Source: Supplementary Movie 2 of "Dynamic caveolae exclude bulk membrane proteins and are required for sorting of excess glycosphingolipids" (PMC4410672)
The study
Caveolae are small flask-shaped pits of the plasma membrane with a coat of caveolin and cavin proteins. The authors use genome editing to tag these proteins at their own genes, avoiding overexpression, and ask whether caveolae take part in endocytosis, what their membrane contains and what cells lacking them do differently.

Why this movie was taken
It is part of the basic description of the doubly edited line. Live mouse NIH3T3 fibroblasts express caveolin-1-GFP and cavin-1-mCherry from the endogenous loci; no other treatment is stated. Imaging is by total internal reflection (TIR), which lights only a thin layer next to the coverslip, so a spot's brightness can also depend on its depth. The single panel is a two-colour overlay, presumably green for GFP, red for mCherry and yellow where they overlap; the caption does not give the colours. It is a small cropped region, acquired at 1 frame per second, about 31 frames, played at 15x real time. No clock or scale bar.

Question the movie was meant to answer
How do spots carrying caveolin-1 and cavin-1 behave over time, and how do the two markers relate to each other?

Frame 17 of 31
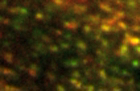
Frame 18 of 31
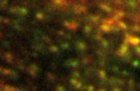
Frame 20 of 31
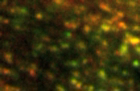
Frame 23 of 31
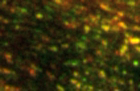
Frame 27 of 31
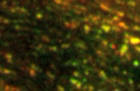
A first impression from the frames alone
Caveolin-1 and cavin-1 separate along the path only when the carrier is fast, so the cavin coat probably travels with it. Frames: the markers overlap when the carrier is slow (about frames 18-19, and again once settled). In fast steps cavin-1 lies ahead of caveolin-1 along the heading (most clearly frames 26-27, weaker at frames 20 and 23). Anchored neighbours lack the offset. Inference: caveolin-1 was exposed before cavin-1, so the offset works as a second clock within each frame and one object carries both coats. If so, a moving caveolar carrier need not shed cavin-1. A carrier whose two coats are polarised, or a tubule with cavin-1 at its front, is an alternative.

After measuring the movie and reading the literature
Colour split on moving caveolae is camera timing
On a fast-moving caveolar carrier the cavin-1 signal runs ahead of the caveolin-1 signal by about what the carrier travels in 0.3 s, as expected if the two colours were photographed one after the other, so the two proteins most likely travel together on this carrier.

The deciding test, exposure times or simultaneous imaging, cannot be run on these files. What follows about cause is inference.

Caveolae need caveolin-1 in the membrane and cavin-1 on its cytoplasmic face. If a moving carrier seems to pull the two apart, has its coat come off? In Movie 2 one small spot travels right from frame 15 to 29, and in its fast steps the red cavin-1 image lies ahead of the green caveolin-1 image.

The split is real. Cavin-1 leads by about 3 px at frames 20, 23 and 26 and lies on caveolin-1, or nearly so, at 19, 21, 22 and 25. The static shift is about 0.3 px. Treating cavin-1 as the same object seen 0.28 frame later (CI 0.22-0.32) reduces the error from 1.77 to 0.61 px; a fixed lead leaves 1.24 px. In 11 of 14 steps cavin-1 has covered 0.24-0.44 of the next caveolin-1 step; in 3 of 14 almost none. Frames 19 and 22 follow a near pause, but frame 25 does not. Synthetic spots confirm the method.

Of seven hand-picked track segments in five movies, all have a positive lag but only four are clear. Movie 3's brighter carrier gives 0.34, with 5 px in flight closing when it parks. One Movie 1 carrier going the other way has cavin-1 in front by up to 9 px, though one of its frames has no offset; a second carrier there fits poorly. Automatic tracks in Movie 1 did not show the reversal. Movie 6 gives about 0.1. In Movie 5 internalised cholera toxin lies further ahead, 0.50 against 0.23 for cavin-1; the intervals overlap, but the paired difference, 0.27 (CI 0.04-0.49), just excludes zero.

Best reading: GFP was exposed first, mCherry about 0.3 s later and far-red after that (0.88). Methods passages list lasers but no timing. A carrier stretching with speed could imitate it (0.07).

For this carrier, then, the first reader's interpretation is supported: the two signals share one path, and cavin-1 is detected in 15 of 15 frames. This argues against wholesale shedding of cavin-1 here. It does not show that the coat is complete, nor speak for carriers in general.

The paper already concludes that motile structures carry both proteins, and Fig. 2a shows the split without comment. Ambiguous colocalisation from non-simultaneous imaging is known (PMC3984138). What remains is a caution for scoring overlap in these movies.

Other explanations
- Tubule or carrier that stretches with speed: about 0.07. Predicts nearly the same offsets and cannot be excluded without metadata. Against: similar lag in one dim and one bright carrier (0.28, 0.34) and CTB further ahead in the one carrier tested.
- Polarised carrier with cavin-1 a fixed distance in front: about 0.02. Against: fits twice (Movie 2) to six times (Movie 3) worse than a lag, 2 of 2 carriers.
- Misregistration or chromatic shift alone: about 0.01. Static shift is about 0.3 px in Movie 2 and 0.9 px in Movie 1, too small for offsets of 3-9 px.
- Two separate objects: about 0.02. They would have to share pauses and jumps for 15 frames; not tested directly.
- Video compression may blur or shrink single offsets. The synthetic control was added after decoding and does not test compression.

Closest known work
Nearest: PMC3984138 (opened in passages): non-simultaneous two-channel imaging of fast vesicles makes true colocalisation ambiguous; integrin and EGF, handled by point-pattern matching. Same artefact; not caveolae, and no fit of offset to velocity in the passages read.
- PMC4410672 (source, opened): same carriers; already concludes from intensity ratio that motile structures have cavin-1; no lag found in passages read.
- PMC7875971 (opened in passages): GFP-Cavin1 puncta undergo fission and fusion and contact Rab5a endosomes; no caveolin-cavin offset.
- PMC7054752 (review, opened in passages): about 1-10% of caveolae released and mobile.
- PMC3903133 (opened in passages): cavin subcomplexes leave caveolae on hypo-osmotic swelling, the contrasting case.
Left as new: only the size of the lag in these movies, a technical caution.

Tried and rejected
- Automatic tracking of Movie 1: six short, slow or mis-paired tracks, lags 0.38, 0.14, 0.19, -0.31, 0.34, -0.18, pooled 0.14, no sign reversal. Inspection showed several diffuse or mis-linked objects. Not used for the estimate, but counted as against.
- Stricter tracker: no pair in Movie 1; in Movie 5 it followed the authors' red arrow (-0.03, discarded); in Movie 6 one pair, lag 0.13.
- Carriers were then picked by eye from time-lapse crops, so the 7 segments are not an unbiased sample.
- Movie 1 carrier f125-135: lag 0.14, RMS 1.86 against 2.16 px at zero lag; median fraction 0.03 over 9 steps.
- Movie 6: least-squares lags 0.10 and 0.11; path fit 0.08 and 0.30.
- Movie 5 CTB lag 0.67 with global static bias, 0.50 with free bias; the lower is reported.
- Movies 2 and 3 could not be located in Movie 1 (best correlation 0.44).

